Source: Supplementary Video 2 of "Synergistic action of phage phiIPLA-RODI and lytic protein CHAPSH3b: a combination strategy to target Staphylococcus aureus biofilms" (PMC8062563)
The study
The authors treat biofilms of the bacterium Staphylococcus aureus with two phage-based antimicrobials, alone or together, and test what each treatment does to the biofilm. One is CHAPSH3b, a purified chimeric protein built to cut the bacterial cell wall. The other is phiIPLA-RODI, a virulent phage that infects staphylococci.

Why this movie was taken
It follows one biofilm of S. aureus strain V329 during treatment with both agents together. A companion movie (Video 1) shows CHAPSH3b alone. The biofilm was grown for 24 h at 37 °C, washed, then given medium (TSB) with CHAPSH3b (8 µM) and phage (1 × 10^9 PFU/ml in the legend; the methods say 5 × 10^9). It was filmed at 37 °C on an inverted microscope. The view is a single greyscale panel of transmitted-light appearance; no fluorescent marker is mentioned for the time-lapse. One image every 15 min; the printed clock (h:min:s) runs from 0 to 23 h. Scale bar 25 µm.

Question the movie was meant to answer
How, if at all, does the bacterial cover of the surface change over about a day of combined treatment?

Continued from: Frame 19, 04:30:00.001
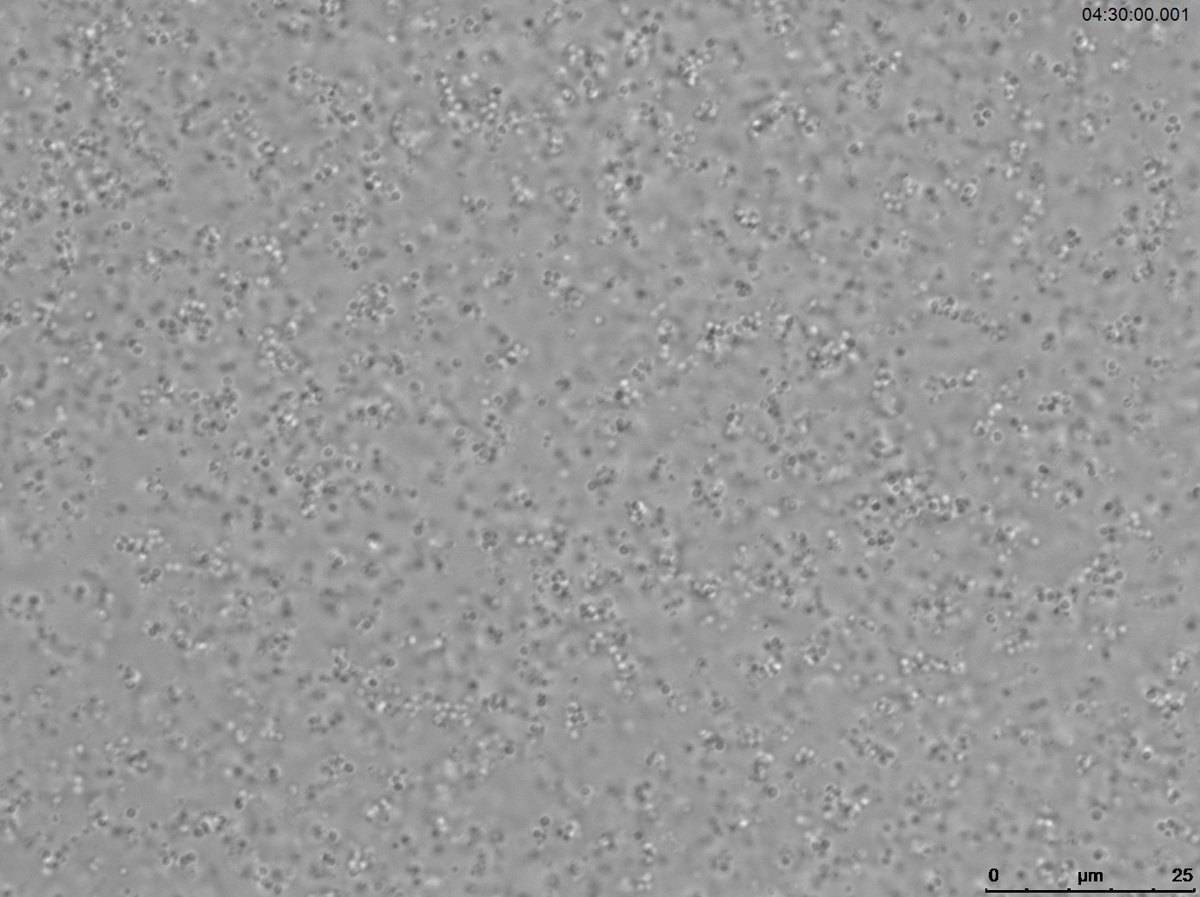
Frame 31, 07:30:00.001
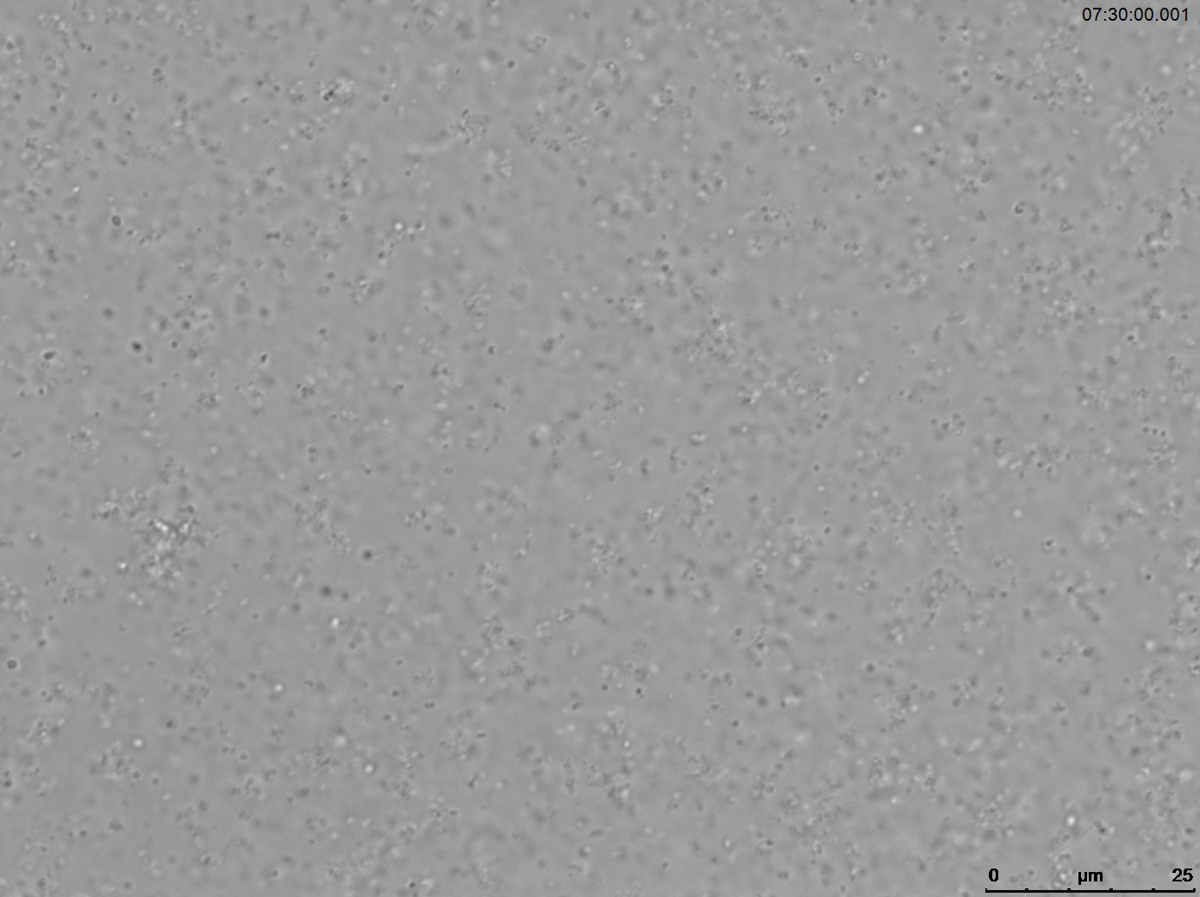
Most of the remaining cocci are now lost, so by 7 h 30 the biofilm is largely a scatter of faint remnants. Distinct dark cell bodies decline throughout: about a third disappear between 4 h 30 and 5 h 30, well over half of the rest by 6 h 30, and few remain by 7 h 15. The loss of contrast is fastest between about 5 h 15 and 6 h 30, when the survivors also change in kind: round, sharply outlined bodies give way to small, pale, irregular specks. One cluster of cocci left of centre holds its place until about 6 h, then fades where it sits, leaving only faint traces. That favours lysis in place over detachment for these cells, since a burst cell loses its dense cytoplasm and leaves a weakly refracting wall ghost. A focus shift may exaggerate the fading, but it persists across the field.

Enzyme cutting and phage lysis could both produce such ghosts. The few dark, round cocci still present may be intact, though their viability is unknown. A loose clump that appears in the left part of the field by 7 h 30 formed too quickly for growth there, so it is probably settled debris or drifting cells.

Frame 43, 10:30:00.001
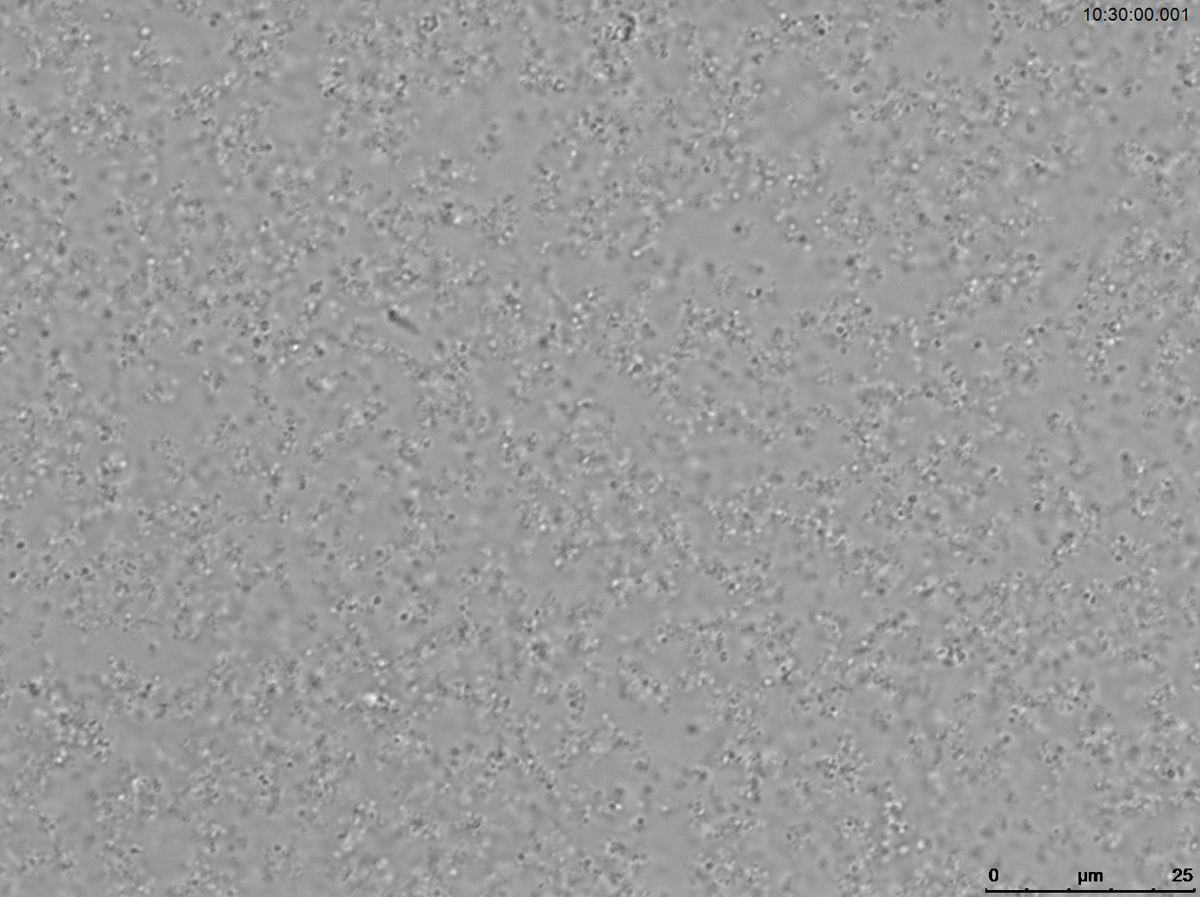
The biofilm's cleared surface gains material again, probably because remnants and loosened cells suspended above it settle back, not because a biofilm is regrowing. Small specks and ragged clusters become much more numerous across the whole field, mostly between 7 h 30 and about 9 h, and the gain is nearly over by 10 h. The returning bodies look smaller and more irregular than the cocci lost earlier: about half appear narrower than 0.75 µm, against a quarter at 4 h 30. Dividing cocci should restore cells of normal size, so this favours wall ghosts and fragments. Early in the return, images 15 minutes apart hardly match; by 10 h 30 many clusters recur in the same places, as expected if mobile material arrives and gradually sticks. The clump seen on the left at 7 h 30 has gone by 7 h 45, when a similar one lies about a dozen micrometres away, so such clumps probably drift.

Lysed cells release DNA, which in *S. aureus* biofilms can link cells and matrix proteins (PMC11188362), and it could bind ghosts into such aggregates. Some round, dark bodies among them may be intact cocci, so limited division cannot be excluded. The even, field-wide arrival does not by itself rule out growth, because scattered survivors could refill a surface in the same way. The amount of material implies that part of what left the surface earlier had stayed suspended nearby.

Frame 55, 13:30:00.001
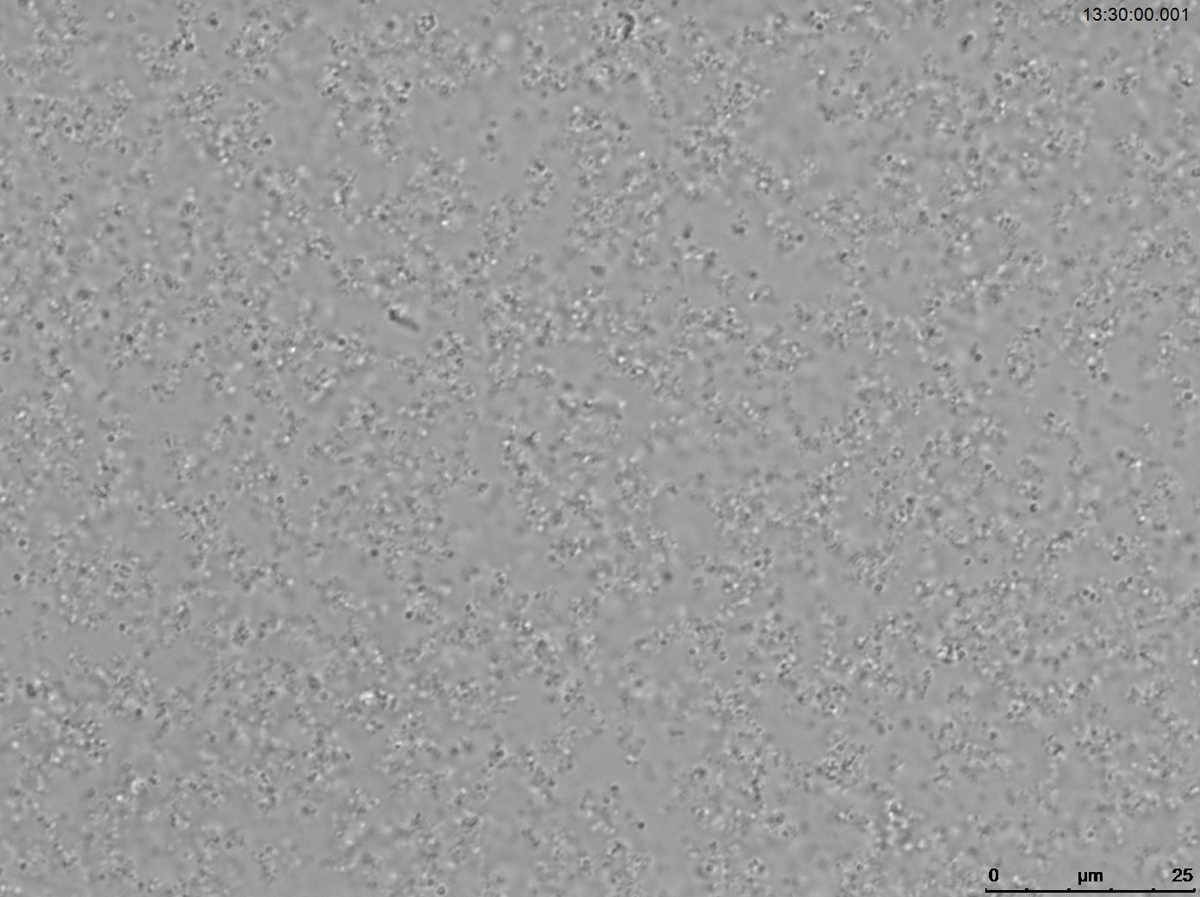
The biofilm does not recover between 10 h 30 and 13 h 30: the ragged cover of specks and clusters rises only slightly, from about 45 to 49 per cent of the surface, with no expanding colonies. In TSB at 37 °C, uninhibited *S. aureus* typically doubles in well under an hour, so even a modest dividing population should have produced obvious growth. A few last remnants settling is the simplest cause of the small gain. The reading that the material is mostly settled ghosts, wall fragments and inactive cells is strengthened. Ongoing lysis by persisting enzyme or phage could also cancel slow division, and the frames cannot exclude that balance.

The remnants are also becoming fixed: successive images match better and better, while loose specks still shift, arrive or leave between the clusters. Many clusters keep their places, so they are probably stuck to the surface or to one another, perhaps through residual matrix or released DNA. Some small, dark, round bodies persist and may be intact cocci, but persistence alone does not show that they are alive.

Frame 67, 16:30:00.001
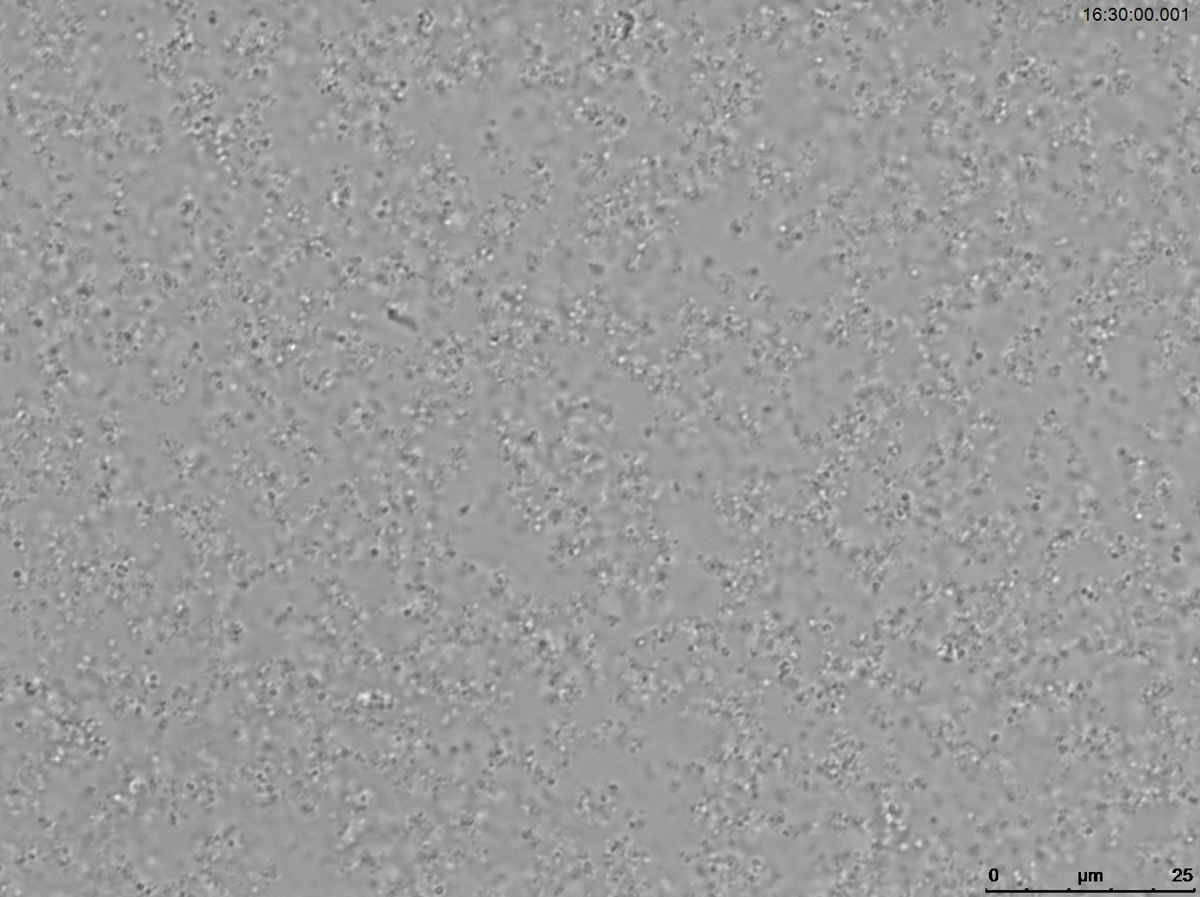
The treated biofilm still shows no recovery: from 13 h 30 to 16 h 30 the cover of specks and ragged clusters stays close to half the surface, and none expands into a microcolony. With the preceding three hours, this makes six hours with only a few per cent of gain, time for a dozen or so doublings by healthy *S. aureus* in TSB. An exact balance between division and lysis is hard to sustain that long, so a mostly dead or non-dividing population is now the likelier explanation. A few dormant cells could still survive unseen, since the small dark round bodies cannot be scored for viability.

Many clusters hold their places, while loose material shifts around them. A pair of round bodies low on the left shows how: it comes into view by 13 h 45, fades by 14 h 30, returns at 15 h 30, fades again and is distinct once more by 16 h 15, each time in the same spot. It is probably tethered at one end and swings through the focal plane, so such flickers are neither growth nor death. Some open spaces near the middle look slightly clearer, probably through local rearrangement rather than renewed killing.

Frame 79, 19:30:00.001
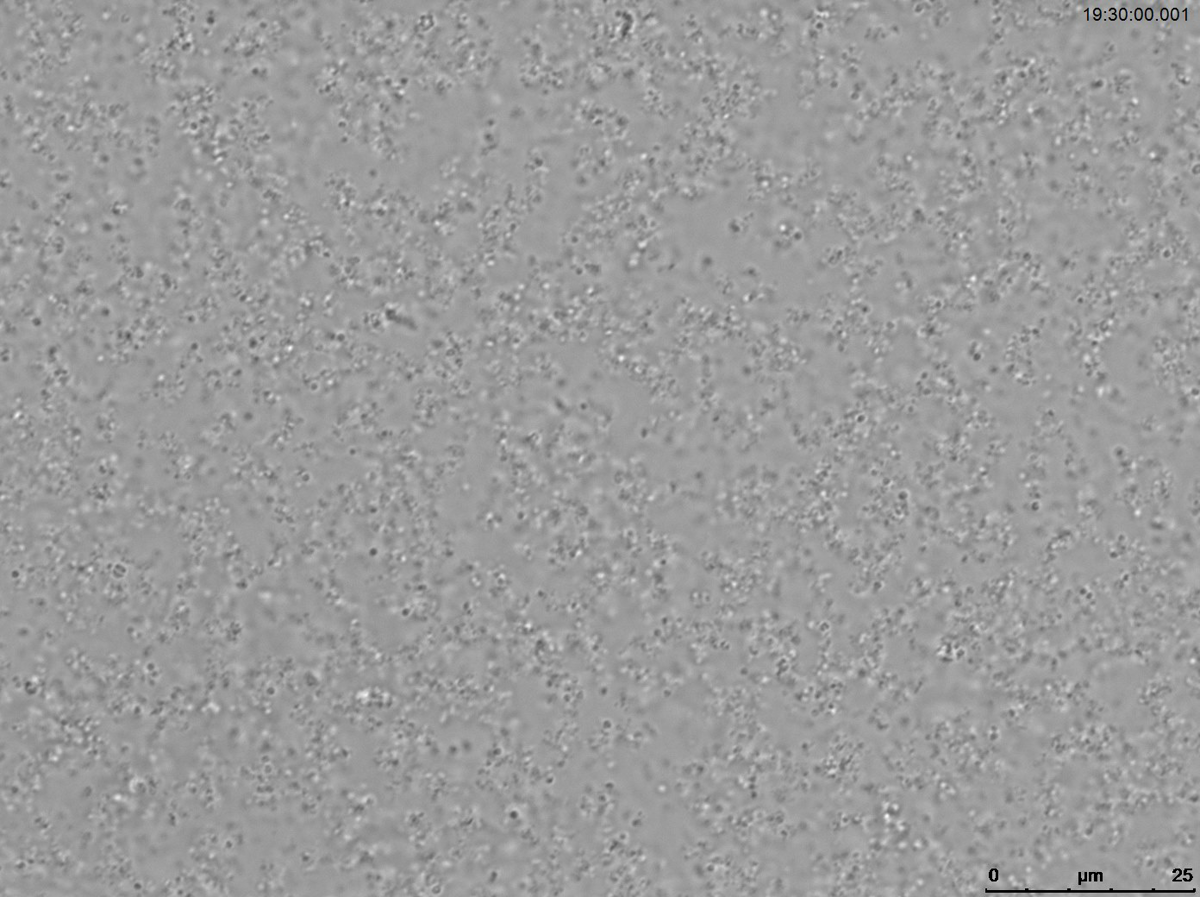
The treated biofilm remains without recovery from 16 h 30 to 19 h 30: specks and ragged clusters cover only slightly more of the surface than before, and none expands steadily. Cover has now gained less than a tenth of the surface in nine hours, in a medium that should support many doublings, so effective regrowth looks still less likely. The slow gain fits continued settling and sticking of remnants, though very limited division is not excluded.

The pair of round bodies low on the left is a useful local test. It is lost from view at 17 h 15 to 17 h 30, returns, and is there again at 19 h 30 without having multiplied. That argues against active division, though the bodies could be intact dormant cocci or wall ghosts on a loose tether. Around it, loose specks shift while many clusters hold, so remnants probably differ in how firmly residual matrix or released DNA binds them. Active enzyme or phage may still be present, but with little visible killing or growth the frames cannot test this.

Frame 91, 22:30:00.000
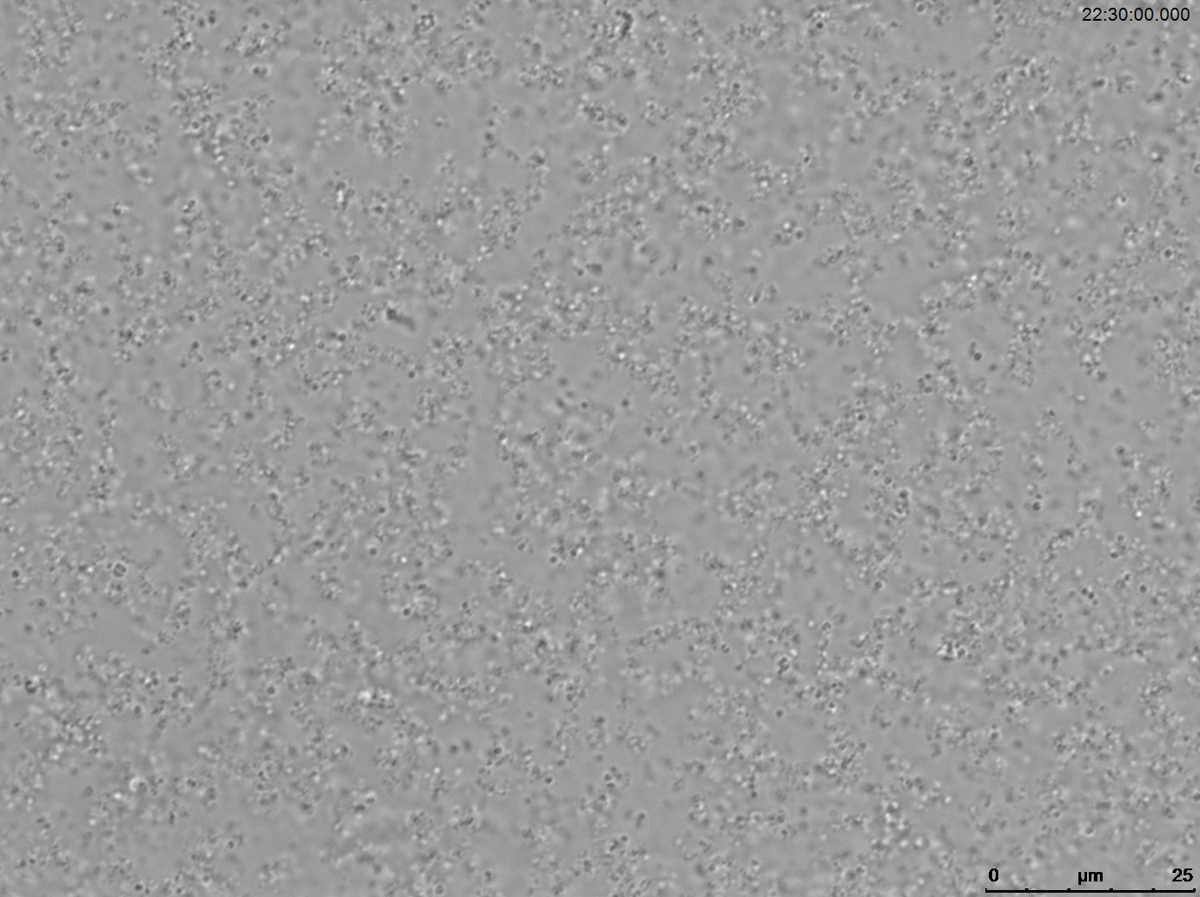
The treated biofilm shows no visible recovery late in the day: from 19 h 30 to 22 h 30 its specks and ragged clusters thicken by only a per cent or two of the surface, and none spreads as a colony. Successive images now match better than at any earlier stage of the late cover, so the remnants are largely stuck in place. The round bodies low on the left are out of view around 21 h, and three or four are distinct at 21 h 30 and 22 h 30; since they come and go in one spot, that is weak evidence for either arrival or division.

Over twelve hours the cover has gained less than a tenth of the surface, far below even one doubling. Escape is possible in principle, since a V329 mutant resistant to this phage and less susceptible to CHAPSH3b has been isolated (PMC8281075); no such outgrowth is visible here. Cells that escape infection may still be vulnerable to wall cutting, but nutrient depletion or simply too few survivors could also explain the absence. This movie alone cannot assign the effect to enzyme, phage or their cooperation, and a few living cocci may remain among the debris.

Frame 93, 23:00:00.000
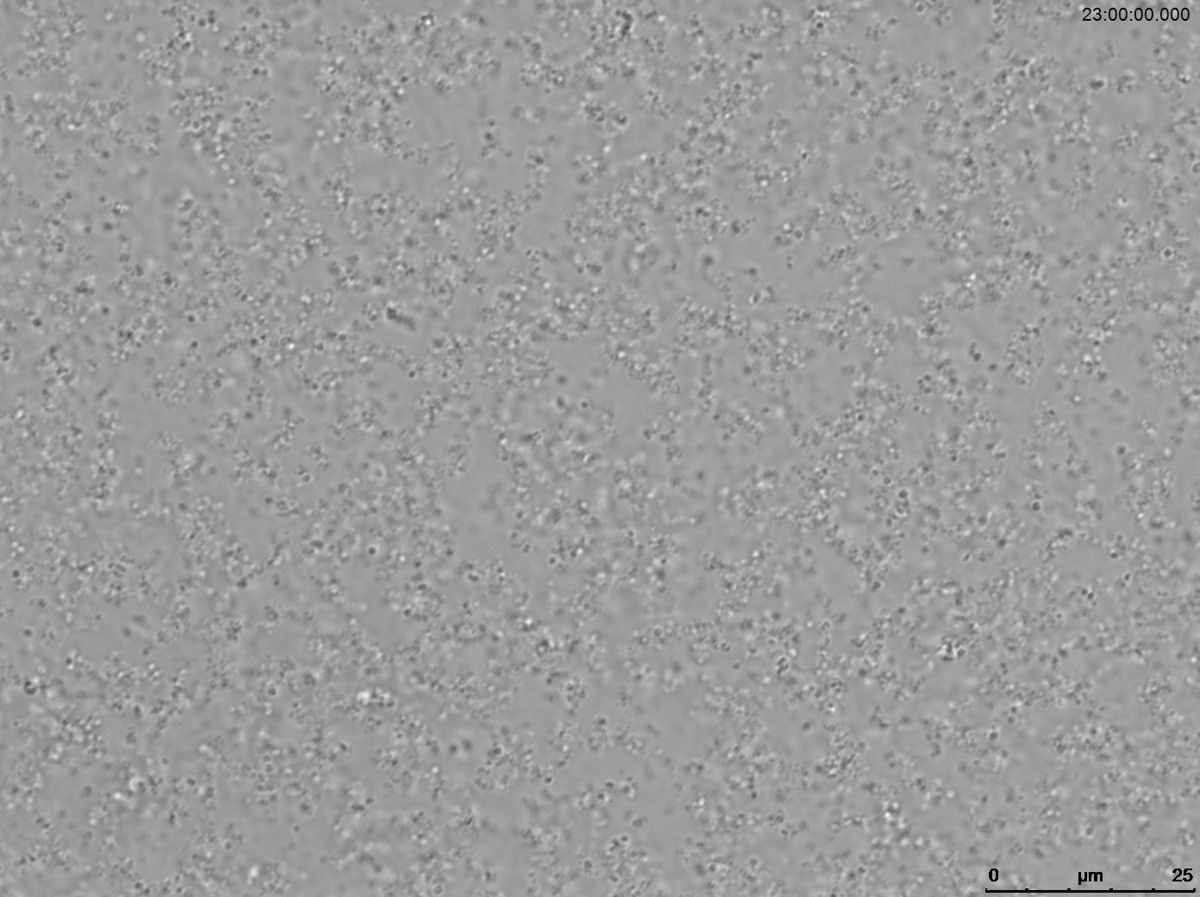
The treated biofilm ends the movie as it has been for hours, with no sign of regrowth. Between 22 h 30 and 23 h the remnants cover about the same share of the surface, and many ragged clusters keep their places, so residual adhesion still holds them. Several dark round bodies in the left part of the field are no longer distinct by 22 h 45, including the group low on the left that has come and gone before. They have probably moved or swung out of focus, so this is not evidence of renewed lysis.

Half an hour allows only about one division, so the case against recovery rests on the nearly stable cover since about 10 h 30. Over the day, combined treatment turned a nearly continuous carpet of cocci into scattered remnants, mostly within the first seven hours, and the later return of smaller, irregular material did not rebuild it. The remaining bodies are probably largely wall ghosts and inactive cells. Viable counts would be needed to detect survivors, and comparison with each agent alone to separate enzyme from phage.

